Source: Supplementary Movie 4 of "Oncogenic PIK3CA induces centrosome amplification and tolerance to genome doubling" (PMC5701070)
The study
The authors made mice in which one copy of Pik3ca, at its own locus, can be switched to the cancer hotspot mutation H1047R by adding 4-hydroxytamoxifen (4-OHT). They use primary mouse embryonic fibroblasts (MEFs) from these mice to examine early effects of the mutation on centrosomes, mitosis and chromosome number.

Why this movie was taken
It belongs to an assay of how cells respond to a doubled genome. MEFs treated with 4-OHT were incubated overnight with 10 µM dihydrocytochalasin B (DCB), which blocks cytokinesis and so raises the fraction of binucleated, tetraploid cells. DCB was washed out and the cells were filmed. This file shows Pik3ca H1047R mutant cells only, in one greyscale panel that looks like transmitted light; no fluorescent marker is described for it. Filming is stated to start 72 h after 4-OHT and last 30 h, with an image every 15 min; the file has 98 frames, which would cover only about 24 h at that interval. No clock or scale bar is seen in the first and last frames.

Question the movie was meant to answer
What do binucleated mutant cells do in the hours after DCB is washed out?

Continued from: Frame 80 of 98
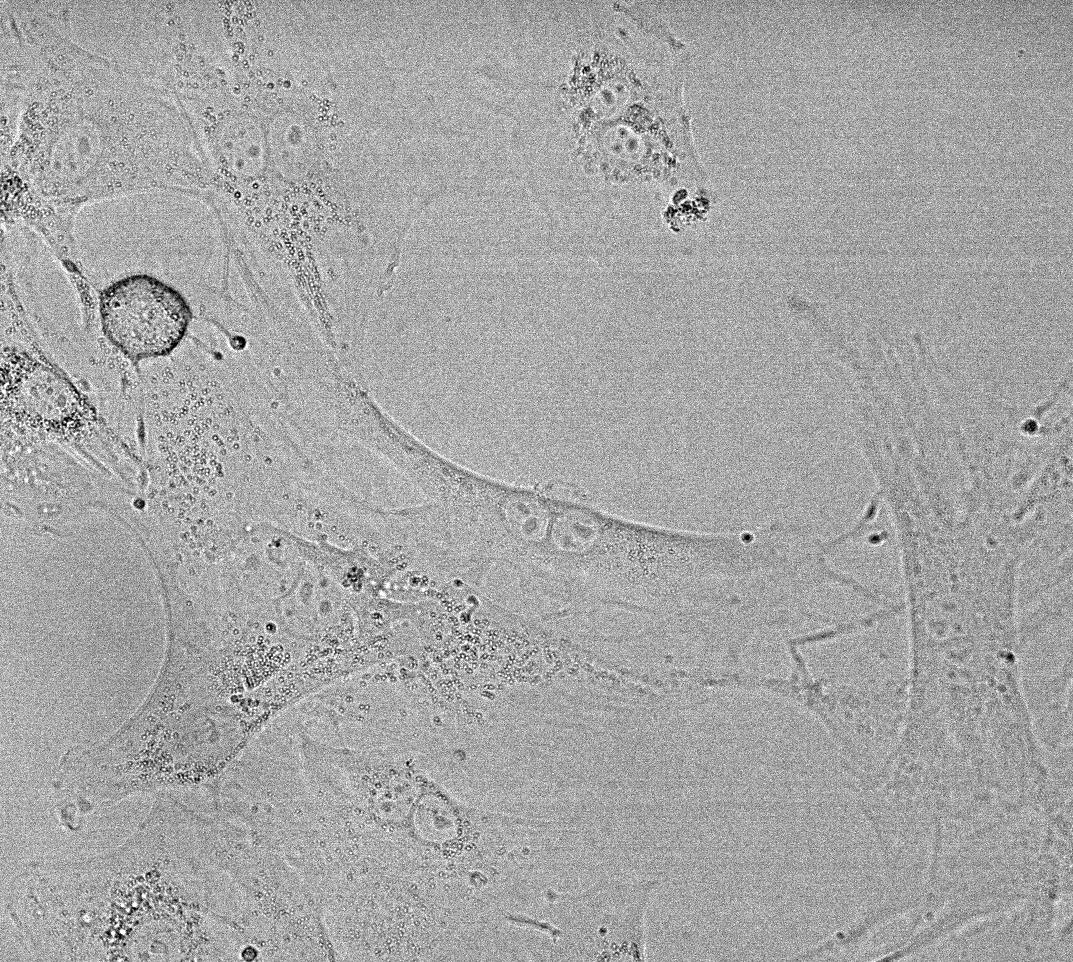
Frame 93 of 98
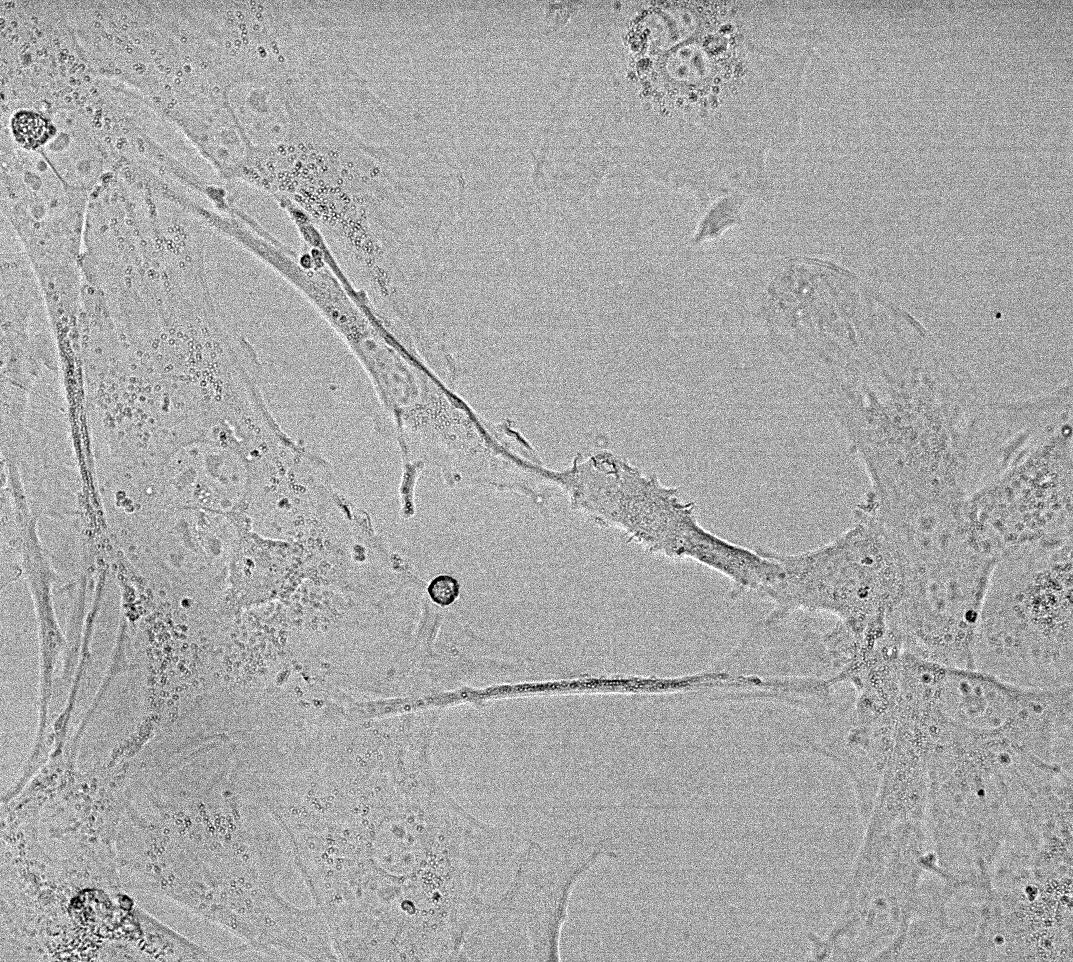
The rounded binucleate cell completes a two-way division. By frame 81, one interval after it was a single sphere, it is two equal round bodies joined by a narrow waist; by frame 82 both push out ruffled margins, and at frame 83 only a thin bridge links them. The contractile ring therefore works in this tetraploid cell too, and no third daughter forms. By frame 93 one probable daughter is spindle-shaped with a single nucleus; the other is hard to separate from its neighbours.

A third binucleate cell then divides: the one stretched along the concave edge. Its two nuclei have clear rims at frame 89. At frame 90, still spread and in focus, the rims are gone and only disordered granular contents remain, as expected after nuclear envelope breakdown. By frame 91 it has rounded into a lemon-shaped body moored by a long thread, and by frame 92 it is two compact bodies in line, joined by a narrow waist. By frame 93 they are respreading with ruffles. Envelope breakdown to cleavage thus took roughly half an hour, with two daughters again.

Other binucleate cells, including those at upper left, left of centre and the top, remain in interphase at about 23 hours.

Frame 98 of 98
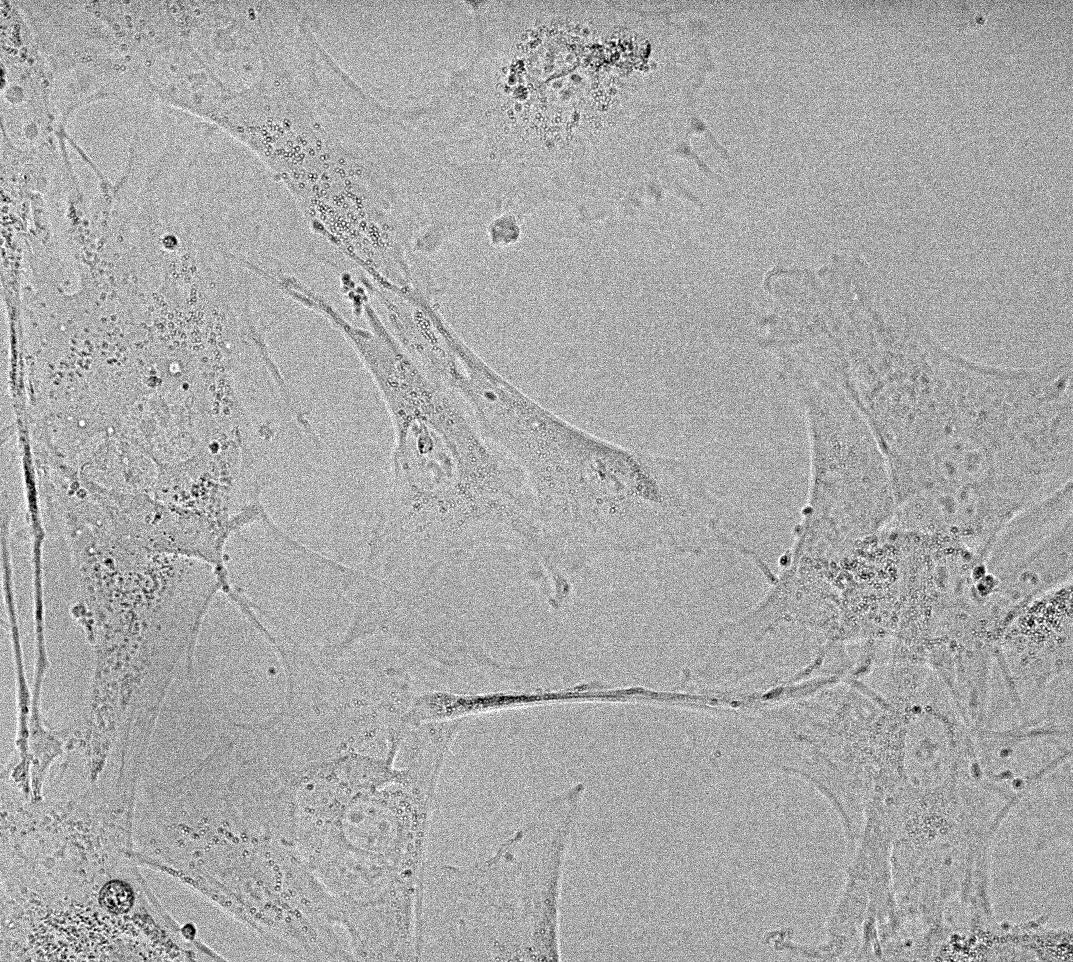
The daughters of the third binucleate division pull apart. The left one flattens by frame 94 while its link to its sister, now merging with the cluster at the right, thins to a beaded thread that parts by about frame 96. This is probably the intercellular bridge left by cytokinesis, broken as each daughter regains adhesion and crawls away. The left daughter spreads away from the break with one probable nucleus near its blunt end, while a broad margin advances from the cluster. The right daughter's nucleus cannot be told from those of its neighbours, so how the chromosomes were shared is not shown.

The top binucleate cell migrates with both nuclei intact, and dark granular material gathers along one side, perhaps attached debris. The left-of-centre cell pulls its margin into tense, concave arcs; its nuclear pair fades, but it does not round.

By the end, three binucleate mutant cells have divided, near 3, 20 and 22.5 h, each into two. Others followed for many hours have not, and may be arrested or only slower. Tetraploidy therefore does not bar re-entry, but most wild-type tetraploid MEFs also entered mitosis in other work (PMC3208627), so without a wild-type film the role of H1047R cannot be judged.

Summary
DCB blocks actin-driven cleavage but leaves chromosome segregation intact, so these mutant fibroblasts begin with two nuclei and a doubled genome. After washout they regain contractility, and their fate depends on whether they re-enter the cell cycle. Times assume 15 min per frame. One binucleate cell stays in interphase until about 2.5 h, rounds by 3 h and is two cells one frame later; each shows a single nucleus by about 7 h, so the parental chromosomes were probably mixed on one two-way spindle. A cell of unknown ploidy at the right edge probably divides at the same time. For the next 16 h the remaining binucleate cells migrate with their nuclei paired, extending and drawing in long processes. A granular cell of unknown nuclear number collapses near 9 h and probably dies. A second binucleate cell rounds near 20 h and cleaves within one frame. A third loses its nuclear outlines near 22 h, rounds, and cleaves in two by about 22.75 h.

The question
The movie answers this in part. Binucleate mutant cells can re-enter mitosis and complete cytokinesis: three do so (frames 11–15, 79–83 and 89–93), each into two daughters, after staying in interphase for very different lengths of time. Of five binucleate cells in the middle and upper left that could be followed for most of the film or until they divided, three divided; the granular central cell and the upper-left cell did not. Others leave or enter the field undivided, so no rate can be given. Cells still in interphase may be arrested or merely slow, since the late divisions followed about 20 h without any sign of mitosis. Without wild-type cells any effect of H1047R is untested, and in other work 88% of wild-type tetraploid MEFs entered mitosis after cytochalasin B (PMC3208627).

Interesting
First, all three binucleate divisions were two-way and fast: no more than about 45 min passed from intact nuclei to two bodies, with no visible multipolar cleavage. The cells probably clustered extra centrosomes into two poles, as most wild-type tetraploid MEFs do (PMC3208627), leaving near-tetraploid daughters. I am confident of the two-way cleavage, less so of the mechanism. Film labelled histone and centrin, then count daughter chromosomes, in mutant and wild-type cells.

Second, paired nuclei stay pressed together while cells stretch, turn and slide past neighbours (frames 54 and 80). Microtubules or nucleus–cytoskeleton links may hold them, or the cells may simply confine them. The pairing is clear, its cause a guess. Track nuclear spacing after nocodazole or disruption of the LINC complex.

Third, one daughter of the first division gathers granules: those resolved around its single nucleus roughly double between frames 20 and 76, while it shows no second division. These could be lipid droplets or lysosomes accumulating through stress, senescence or PI3K-driven metabolism. The rise in this one cell is fairly clear, although changing spread and focus affect the count; its meaning is a guess. Stain for lipid, LAMP1 and senescence-associated β-galactosidase in mutant and wild-type cells, with and without DCB.

